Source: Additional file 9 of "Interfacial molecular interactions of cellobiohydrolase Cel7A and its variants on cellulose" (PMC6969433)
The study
The authors image single molecules of the cellulose-degrading enzyme Cel7A from the fungus Trichoderma reesei on purified algal cellulose fibrils. They compare wild type with E212Q, a point mutant with strongly reduced catalysis, each either intact or as the isolated catalytic domain ("core", without linker and cellulose-binding module).

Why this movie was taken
It is one of two supplied movies of E212Q core. The enzyme carries the dye Cy5 (bright on dark); spots are individual labelled enzymes at the surface. The acid-treated fibrils, not themselves stained here, lie on hydrophobically silanized glass passivated with BSA. Imaging is by total internal reflection fluorescence, which excites only about 100 nm above the glass, over a roughly 50 µm wide area. Single panel, 66 × 66 µm, 1 frame per second (2500 frames, about 42 min; the compressed file may repeat images). An oxygen-scavenging buffer slows Cy5 bleaching, but dye loss can also make spots disappear. No clock or scale bar.

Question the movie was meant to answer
Where on the surface do the catalytic-domain mutant enzymes bind, and how long does each stay?

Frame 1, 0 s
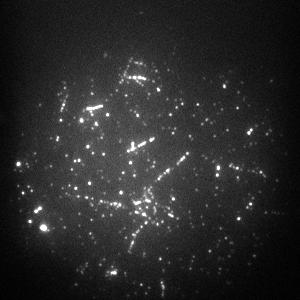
Cel7A's catalytic domain normally holds a single cellulose chain in a tunnel-shaped active site, entering from the chain's reducing end and cutting off cellobiose as it slides along. Glu212 is the nucleophile for that cut, so E212Q should still be able to thread a chain but hardly hydrolyse it, and processive travel, which depends on repeated cutting, should largely stall. The core also lacks the cellulose-binding module, so its own domain must find and grip the surface. The experiment therefore asks where this domain binds unaided and how long it stays when catalysis can barely move it along.

Enzyme is already on the surface in this first frame. Cy5-labelled cores line up in straight or gently bent rows, some beaded and some nearly continuous, outlining unstained fibrils and a tangle where several probably cross. Binding along the fibril length shows that the domain can occupy many sites without its module, but cannot tell threaded enzymes from ones resting on the outside. Scattered single spots may sit on short cellulose fragments or stick to the passivated glass. The brightest blobs are probably clusters or aggregates. Sparse signal toward the edges partly reflects weaker illumination, and residence times cannot yet be judged.

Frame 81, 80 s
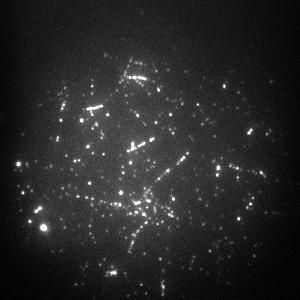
The bound population is exchanging slowly: most cores hold their sites through these 80 s while a minority are lost and new ones arrive. The straight rows and the fibril tangle keep most of their spots, so the catalytic domain can stay for over a minute without its binding module. The long diagonal row beside the tangle has thinned a little; each loss could be release or Cy5 bleaching. On the row on the right, a core lands at the far end at about 30 s and has faded again by about 60 s, which is more easily read as binding from solution.

A bright single spot above the row left of the tangle is a warning about such readings. It goes dark within about 20 to 30 s, is bright again at about 60 s and is nearly dark at 80 s, always at one place. A blinking Cy5 on an enzyme that never left is probably simpler than repeated rebinding there, so a dark site is not necessarily an empty one.

No core visibly travels along a fibril. That fits stalled catalysis but hardly tests it: wild-type Cel7A on bacterial cellulose is mostly static, and its runs average about 40 nm at 3 nm per second (PMC8390518), far below one resolvable spot here. Probably the lasting cores are threaded and the brief ones loosely held, but the images cannot separate these states.

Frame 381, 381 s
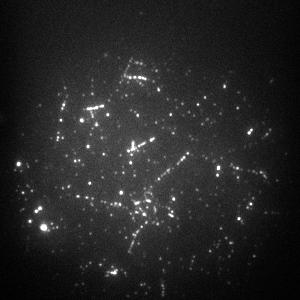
The catalytic domain now shows two kinds of binding: a long-lived set that keeps its sites for five minutes, and a shorter-lived set that keeps turning over around it. About four in five of the starting sites stay lit throughout the first 300 s, including most bright cores in the short rows, along the row left of the tangle and among the isolated spots. Unseen replacement at the same site is possible, and the brightest may be several enzymes.

The flickering spot above the row left of the tangle flashes on and off until about 235 s, then stays dark apart from one flash near 260 s. Repeated flashes followed by lasting loss are what a blinking dye that finally bleaches, or an enzyme that finally leaves, would give. Real arrivals are clearer: on the far-left row a core switches on at about 280 s and holds, and others appear beside the brightest cluster and, from about 350 s, below the branched central row.

A bright core midway along the diagonal row dims, so that its fainter neighbours become distinct; that stretch has lost signal overall since the start. The tangle loses some faint cores too.

The rows keep their course, which fits little hydrolysis, though fibril loss would not show directly. The stable cores are probably threaded on chains they cannot cut, so leaving would require backing off the chain, but tight non-productive sticking would look the same.

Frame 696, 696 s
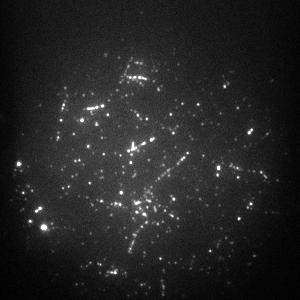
Turnover continues around the long-lived set. About two thirds of the starting sites have never been seen dark by ten minutes, notably in the short rows and the branched central row. Some Cy5 dyes can evidently last that long, unless sites are refilled unseen or several enzymes share a spot.

The main change is on the row left of the tangle, whose outer half is largely vacated. Between about 475 and 550 s its three bright outer cores drop one after another, and that half loses roughly three quarters of its signal, while the part nearest the tangle stays bright. By 696 s a core lights nearer the tangle, more likely a new arrival than a traveller, since no stepwise movement links it to the lost ones. A core just above this row is bright from about 480 s and gone by 560 s, a stay of little over a minute.

On the diagonal row a faint core settles beside the middle at about 555 s and remains, while the core at its tangle end dims by about a third between 500 and 700 s. The stretch between this row and the tangle holds no core, so the images do not show whether the fibril continues there.

Neighbouring sites on one fibril thus differ widely in residence, perhaps through chain accessibility or how deeply each core is threaded, though bleaching and blinking add scatter.

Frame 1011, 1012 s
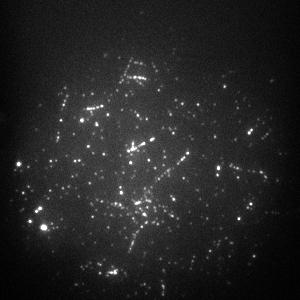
Arrivals balance losses in number: about 310 labelled spots are lit at any time, as at the start, so enzyme in solution is probably still refilling sites. Their summed light has nevertheless fallen by nearly a fifth, and the brightest spots dim most, as expected if multi-enzyme spots lose dyes or enzymes one by one. One bead of a short row drops in this way at about 855 s. The long-lived set has reached nearly 17 minutes at many sites, including the branched central row.

New cores show very different stays. One appears next to the bright core above the tangle at about 885 s, brightens and remains. One lands on the middle of the diagonal row at about 895 s and is gone by 925 s, and one beside the row at the far left is seen only around 795 s. The same kind of surface thus accepts both brief and lasting binding.

The short row near the right edge, marked by two or three cores since the first minutes, becomes more even: its brightest core has faded while the site at its inner end brightens by about 1000 s. That fibril was already occupied, and binding along it is being redistributed.

The gap between the diagonal row and the tangle stays empty. Weaker binding, absence of an accessible fibril there and chance cannot be separated.

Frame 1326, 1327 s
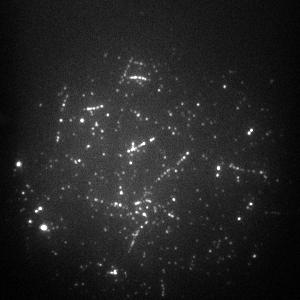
The cores keep exchanging around the long-lived set. The number of lit spots is unchanged, while their summed light has slipped to about 77% of the start, so occupancy looks more stable than the signal per site.

On the diagonal row, the brightest bead near the far end halves in one step at about 1170 s and then holds level. Loss of one of two labelled enzymes, or of one of two dyes, sharing an unresolved spot would look like this. The row looks more even because of that loss, not because it filled. On the row left of the tangle, an outer site that had been almost dark since about 480 s lights again at about 1310 s, so that fibril still offers sites, as expected if the mutant barely consumes cellulose.

The short row near the right edge shrinks as the cores at its ends fade by about 1250 s, leaving mainly the middle one. That middle site has been lit for 22 minutes, although dimmer than at first.

Brief visits continue: a core beside the outer branched row is bright for only about half a minute from about 1050 s, another beyond the far end of the diagonal row for about 35 s from 1220 s. A single core below the branched central row is lost by 1064 s.

The branched central row and parts of the short rows persist at 22 minutes. Probably their cores are threaded and stalled, though unseen refilling could also sustain the signal.

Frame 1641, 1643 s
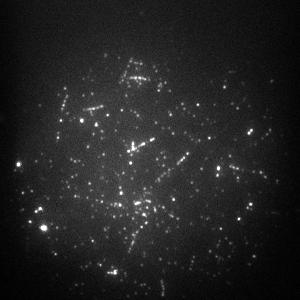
The long-lived set is eroding unevenly while exchange continues around it. The short row nearer the far-left row loses its brightest bead by about half around 1450 s, and beads of the other short row drop at about 1550 to 1650 s. Both had already lost or gained single beads earlier, so this is further stepwise loss, probably cores leaving or bleaching without full replacement. The branched central row stays bright past 27 minutes. The field as a whole is fading slowly, with spots now at roughly three quarters of their starting summed light and the haze around them lower too, so bleaching of long-held dyes probably contributes everywhere; the uneven steps are local.

Elsewhere, a core midway along the diagonal row is lost by about 1360 s. A core that had settled on the row on the right at about 1170 s is gone by about 1640 s, leaving a gap, and the pair beside the tangle, on the side away from the beaded row, fades by about 1484 s.

Refilling is seen as well. The outer end of the short row near the right edge, dark since about 1250 s, is lit again from about 1450 s, and a core arrives at the outer end of the beaded row at about 1605 s. Another site between the far-left row and the tangle is bright at 1327 s, dim by 1380 s and bright again at 1484 s. These could be rebinding at favoured sites or dye blinking, a reminder that apparent long residence may include unseen replacement.

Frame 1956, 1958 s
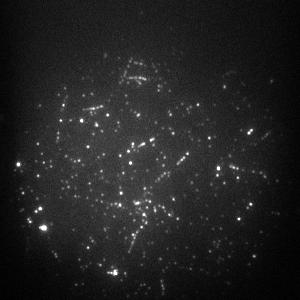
The junction of the branched central row empties abruptly. It is as bright as before until about 1770 s and has lost most of its signal within about 10 s. The side branch beside it dims only partly, some 15 s later, and keeps a couple of separate cores, and the outer part of the main row is unchanged. The lost signal is concentrated in a spot about as small as a single core but brighter than most. Several enzymes leaving together as one cluster, or one short chain segment detaching with its cores, would explain so sudden a loss better than independent release or bleaching; a single site can still bleach in one step. Lifting of the fibril is less likely because its neighbours stay in view.

Exchange elsewhere gives some complete stays. The core that joined the bright one above the tangle at about 885 s is lost at about 1785 s, after some 15 minutes. A core on the beaded row is bright only around 1890 to 1920 s. One isolated core below that row is lost at about 1810 s, and another settles nearby by 1905 s.

Occupancy also shifts along fibrils. On the row on the right, signal near the inner end doubles at about 1890 s and holds, so labelled enzyme and accessible sites both remain. Midway along the diagonal row the last faint cores go at about 1900 s, leaving a gap. The short rows persist only faintly.

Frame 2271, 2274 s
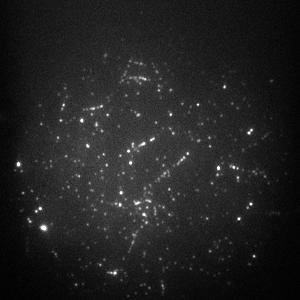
Exchange goes on without emptying any fibril, while occupancy shifts between neighbouring stretches. The diagonal row partly refills: a faint core reaches into its middle gap from about 2000 s and another sits beside it from about 2255 s, so the row looks nearly continuous at 2274 s. At the tangle's edge facing this row a flickering core appears from about 1980 s, narrowing the gap between them without closing it. Sites there can still take enzyme.

The tail descending from the tangle loses the core nearest the tangle but one at about 2120 s and dims farther along over the next 100 s, leaving a thin line. The arc on the tangle's opposite side fades to about half. Stepwise loss fits individual release or bleaching.

The far-left row supplies the clearest long stay so far. The core that switched on there at about 280 s goes dark at about 2250 s, a stay of some 33 minutes with both ends in view, provided no replacement went unseen.

Brief visits are clear too: a core appears beside the branched central row at about 2220 s and is gone within 10 s, although blinking is also possible. That row's outer cores have held for almost 38 minutes. Probably these are stalled, threaded enzymes, though unseen refilling remains possible.

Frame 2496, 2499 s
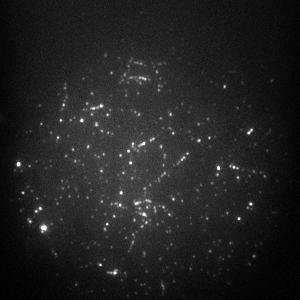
The cores keep turning over to the end of the movie. Between the outer end of the branched central row and the diagonal row, cores line up by 2462 s: the two nearest the diagonal row have been there for most of the movie, and newcomers from about 2325 and 2425 s extend the line toward the branched row. It probably marks a fibril or exposed stretch that was only half occupied. The diagonal row's middle gap widens again when its recent visitor leaves by about 2300 s. On the tail below the tangle, the site emptied at about 2120 s is lit again from about 2460 s, so losing a core there had not destroyed the site.

Short visits remain common. A core below the central row is seen from about 2365 to 2405 s, a spot below that row's inner end lights again at about 2290 to 2330 s, and two bright cores arrive beside the tangle only in the last seconds. Others last far longer, as the central row's outer sites, still bright near 42 minutes, show.

The catalytic domain thus binds all along fibrils without its module, for seconds to tens of minutes. No core clearly travels: well-separated cores that stay throughout end typically within about 20 nm of where they began. This shows that lasting cores do not walk, but 40 nm runs like those of wild type (PMC8390518) would be hard to rule out for each core. The longest stays are probably threaded enzymes, but the movie's end cuts them off, and bleaching, blinking or unseen replacement blurs true residence.

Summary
Cel7A's catalytic domain binds cellulose without its binding module, and E212Q should let it thread a chain while barely cutting it. At 0 s, labelled cores already trace several fibrils, a tangle and scattered single sites. Over the next minutes they separate into a changing population and a long-lived set. About 310 spots are lit at any time from start to end, so arrivals balance losses in number, and labelled enzyme in solution probably keeps refilling sites. Their summed light still falls by about a third, because multi-enzyme spots lose dyes or enzymes without full replacement.

Fibrils diverge. The outer half of the row left of the tangle is largely vacated between about 475 and 550 s and partly refilled from about 1310 s. The short rows lose beads in steps, mainly after about 1450 s. The branched row's junction empties within about 10 s near 1775 s, yet its outer sites remain occupied at 2499 s. The diagonal row thins and opens a gap in its middle at about 1900 s that is only briefly narrowed. No core clearly travels and fibril courses hold, which is consistent with stalled catalysis but does not test it closely.

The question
The movie answers where clearly at fibril scale, but how long only partly. Cores bind along the length of fibrils and in the tangle, with occupancy differing between neighbouring stretches (0, 381, 1327 and 2499 s). The images cannot resolve individual chains or crystal faces, and isolated spots may sit on fragments or glass.

Stays range from about 10 s (beside the branched row, 2220 s), through about 15 minutes (above the tangle, 885 to 1785 s) and 33 minutes (far-left row, 280 to 2250 s), to the full movie. About a third of the starting sites are never seen dark in nearly 42 minutes, and nearly 60% are lit near the end. Bleaching and blinking shorten apparent stays, unseen replacement or several enzymes per spot lengthens them, and the movie cuts off the longest.

Long stays alone do not prove stalled threading. In one of the same study's movies of wild-type core, which can cut, about 14% of starting sites likewise never go dark; in the other E212Q core movie it is about 20%. The order fits longer holding by the mutant, but illumination and labelling may differ between movies. Elsewhere, most wild-type Cel7A on bacterial cellulose also sits still (PMC8390518), and removing the binding module there changed off-rates by less than twofold (PMC13315674). True residence needs per-spot traces and bleaching correction.

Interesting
First, a dark site is not always empty. The spot above the row left of the tangle goes dark and returns many times at one place before staying dark after about 260 s. I think blinking is the likelier cause, but rebinding at a favoured site is possible. Comparing the dark times at different enzyme concentrations would decide, since rebinding should quicken with more enzyme and blinking should not.

Second, the junction of the branched row loses most of its signal within about 10 s near 1775 s while neighbouring cores stay. A cluster leaving at once, or a chain segment detaching with its cores, would fit; a fibril lifting out of the thin excitation layer would probably have dimmed the neighbours too. I am moderately sure that it was not independent bleaching. Labelled cellulose imaged alongside would show whether material left.

Third, some fibril sites are reused: the outer end of the short row near the right edge is dark by about 1250 s and lit again from about 1450 s, and a site on the tail refills at about 2460 s after some six minutes. Sites therefore seem to survive a departure, as expected without hydrolysis. Meanwhile the short rows dim and do not recover, and bleached enzymes that stay threaded might block refilling there; this is speculative. Adding enzyme with a second dye would test whether the dim sites are still occupied.

